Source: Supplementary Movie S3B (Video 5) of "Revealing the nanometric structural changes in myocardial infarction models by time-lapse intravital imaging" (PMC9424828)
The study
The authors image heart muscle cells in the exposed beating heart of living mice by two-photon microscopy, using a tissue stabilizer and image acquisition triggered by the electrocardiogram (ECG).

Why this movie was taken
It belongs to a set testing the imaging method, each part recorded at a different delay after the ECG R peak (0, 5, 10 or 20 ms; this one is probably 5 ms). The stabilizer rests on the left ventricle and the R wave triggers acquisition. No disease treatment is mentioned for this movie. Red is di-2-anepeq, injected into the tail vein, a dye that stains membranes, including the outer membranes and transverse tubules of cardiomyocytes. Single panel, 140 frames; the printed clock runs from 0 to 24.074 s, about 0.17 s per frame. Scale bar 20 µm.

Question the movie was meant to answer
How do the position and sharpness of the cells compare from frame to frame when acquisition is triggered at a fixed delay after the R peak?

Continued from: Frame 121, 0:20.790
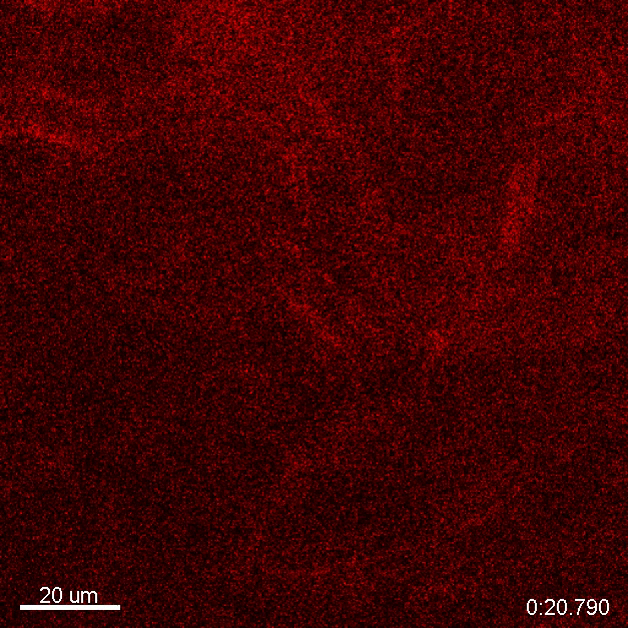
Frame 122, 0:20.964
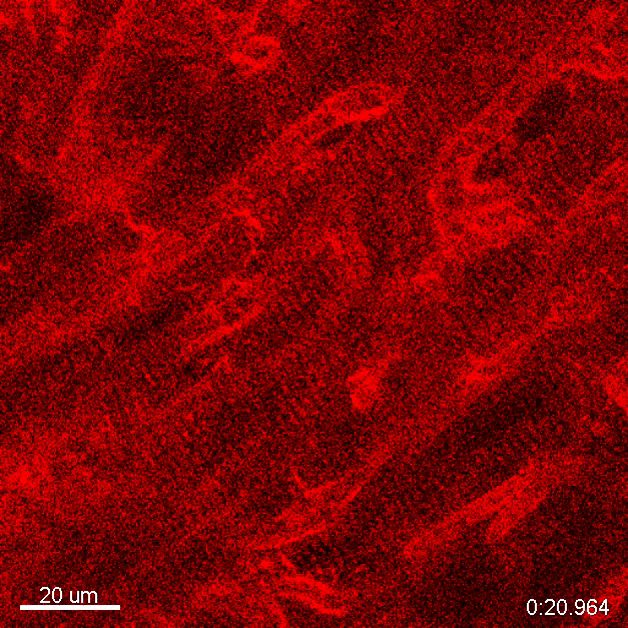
The ventricular wall brings stained muscle back into optical reach within 0.17 s, probably one beat, ending a fourth reversible disturbance. Signal returns on the third frame after the loss began, the same order as near 5.9 and 16.1 s, so the recovery time is fairly reproducible even if the path differs. Bleaching or dye loss is again ruled out as the cause of the dark frames.

Di-2-anepeq marks long, roughly parallel myocyte borders and probable vessels: a ring 8–10 µm across, a looped tube among the fibres, and short branches, some sloping against the fibres. Such branches could account for the mixed directions of the previous frame, favouring out-of-focus vessels over uneven tissue distortion.

Two short jagged borders crossing the fibre direction could be intercalated discs, but neither clearly matches the tracked one. Cross-striations about 2 µm apart, probably T-tubules, show in several myocytes, as in the first sharp frames after earlier blackouts, so these cells moved little while scanned. Many myocyte borders are nevertheless soft beside sharp vessel membranes, which points to slanted borders or uneven depth more than to motion.

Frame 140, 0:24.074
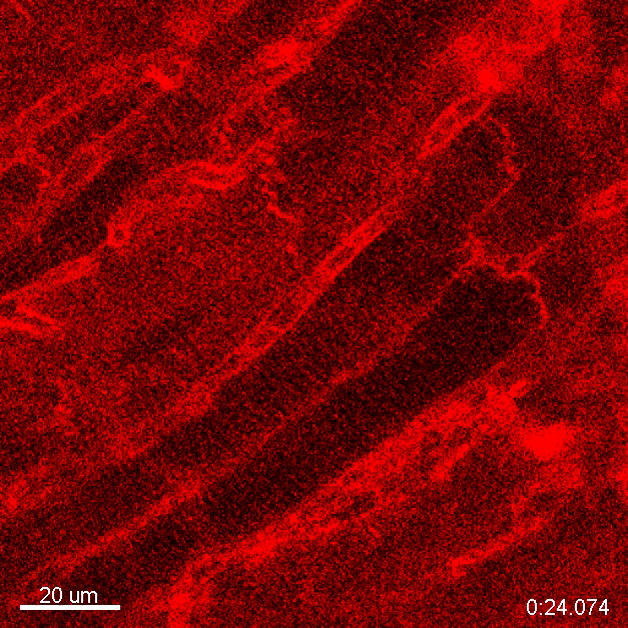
The ventricular wall brings the stepped disc back by 21.12 s and slows again, making a fifth slide after a dark frame. From 21.48 s, at half-second steps, the probable intercalated disc moves about 18, 8, 5, 3 and 4 µm. The last step partly reverses direction and is graded: first-scanned tissue shifts about 2 µm, the disc 4 µm and strongly stained tissue beyond it about 8 µm. This again fits wall motion during the scan, although local shortening could contribute.

The three-beat swing continues to the end, with the disc standing out at 22.17, 22.68, 23.20 and 23.73 s and moving back about 21 µm in the single beat to 23.89 s.

Di-2-anepeq still outlines the disc across neighbouring myocyte ends and a long capillary beside them, so dye loss remains unlikely. T-tubule striations, strong at 20.96 s, are weaker by 21.48 s and remain so. The darkest myocyte stays dim inside throughout, perhaps because fewer stained tubules lie in its imaged plane.

The movie ends 3.5 s after the last blackout, before another would be due. R-wave triggering therefore brings the same cells back repeatedly, but guarantees neither position nor sharpness; breathing remains the likeliest unmeasured cause.

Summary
On each beat, depolarization spreads along the sarcolemma and T-tubules, calcium release triggers sarcomere shortening, and the ventricular wall carries myocytes and capillaries with it. Di-2-anepeq shows those membranes, but not voltage, calcium or force. Frames about 0.17 s apart probably sample one beat each.

The wall moved in two rhythms. On every third frame, about every 0.52 s, it swung the same myocytes sideways by roughly 10–25 µm and back. More slowly, it repeated a larger disturbance: signal almost vanished at 0.00, 5.54, 10.75, 15.75 and 20.62 s, returned within one to three frames, and the same myocytes then slid back more and more slowly. One frame before each of the last four losses the fibres flattened while still well stained; at 20.44 s the probable intercalated disc could be followed through this, and had jumped about 50 µm. It nevertheless lies within about 5 µm of its 14.03 s position at 24.07 s, with its outline preserved. The wall therefore mostly transports these cells elastically rather than slipping to a new resting place. Breathing is the likeliest cause of the fast swing, but it was not recorded.

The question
Partly answered. R-wave triggering brings the same cells back, but secures neither their position nor their sharpness. Between disturbances, once the slow slide has died down, frames three apart usually agree within a few micrometres, whereas successive frames often differ by 10–25 µm (3.46–3.64 and 23.73–23.89 s), jump about 50 µm (20.27–20.44 s) or lose the cells (10.75, 15.75 and 20.62 s). Half-second comparisons therefore flatter the stability. Sharpness varies separately: T-tubule striations are strongest in the first sharp frames after each loss (0.35, 5.90, 11.1–11.3, 16.12 and 20.96 s) and weaker at steadier times. Three companion recordings of the same set, probably at the other delays, show the same three-frame pattern and blackouts every 4–6 s, so neither is peculiar to the probable 5 ms delay. Earlier cardiac intravital work likewise found gating on the cardiac cycle alone insufficient, because lung movement also displaces the heart [PMC6901937].

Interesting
1. The large disturbance recurs after about 5.5, 5.2, 5.0 and 4.9 s, roughly ten times slower than the three-beat swing. Its flattened, dark and often dim frames are consecutive, whereas ordinary breaths slipping against the heartbeat would disturb every third frame; frame spacing stays at 0.15–0.19 s, so irregular beats are not apparent. A gasp or deeper machine breath could explain it. Recurrence is certain; the cause and the shortening trend are tentative. Recording ECG and airway pressure, with brief ventilation pauses, would test both rhythms.

2. Tissue scanned later often moves farther: between 14.03 and 24.07 s first-scanned tissue shifts about 4 µm and strongly stained tissue beyond the disc about 7 µm. Motion during the scan is likely, but regional strain or local shortening could contribute. Reversing the scan direction would reverse a scan artefact; faster scans with sarcomere-length measurement would test shortening.

3. One myocyte stays darker inside than its neighbours, including at 14.03 and 24.07 s. It may have sparse T-tubules, poor dye access or a different imaged depth. The contrast is clear; its meaning is uncertain. A gated depth stack, then fixation and T-tubule staining of the same cell, would test this.

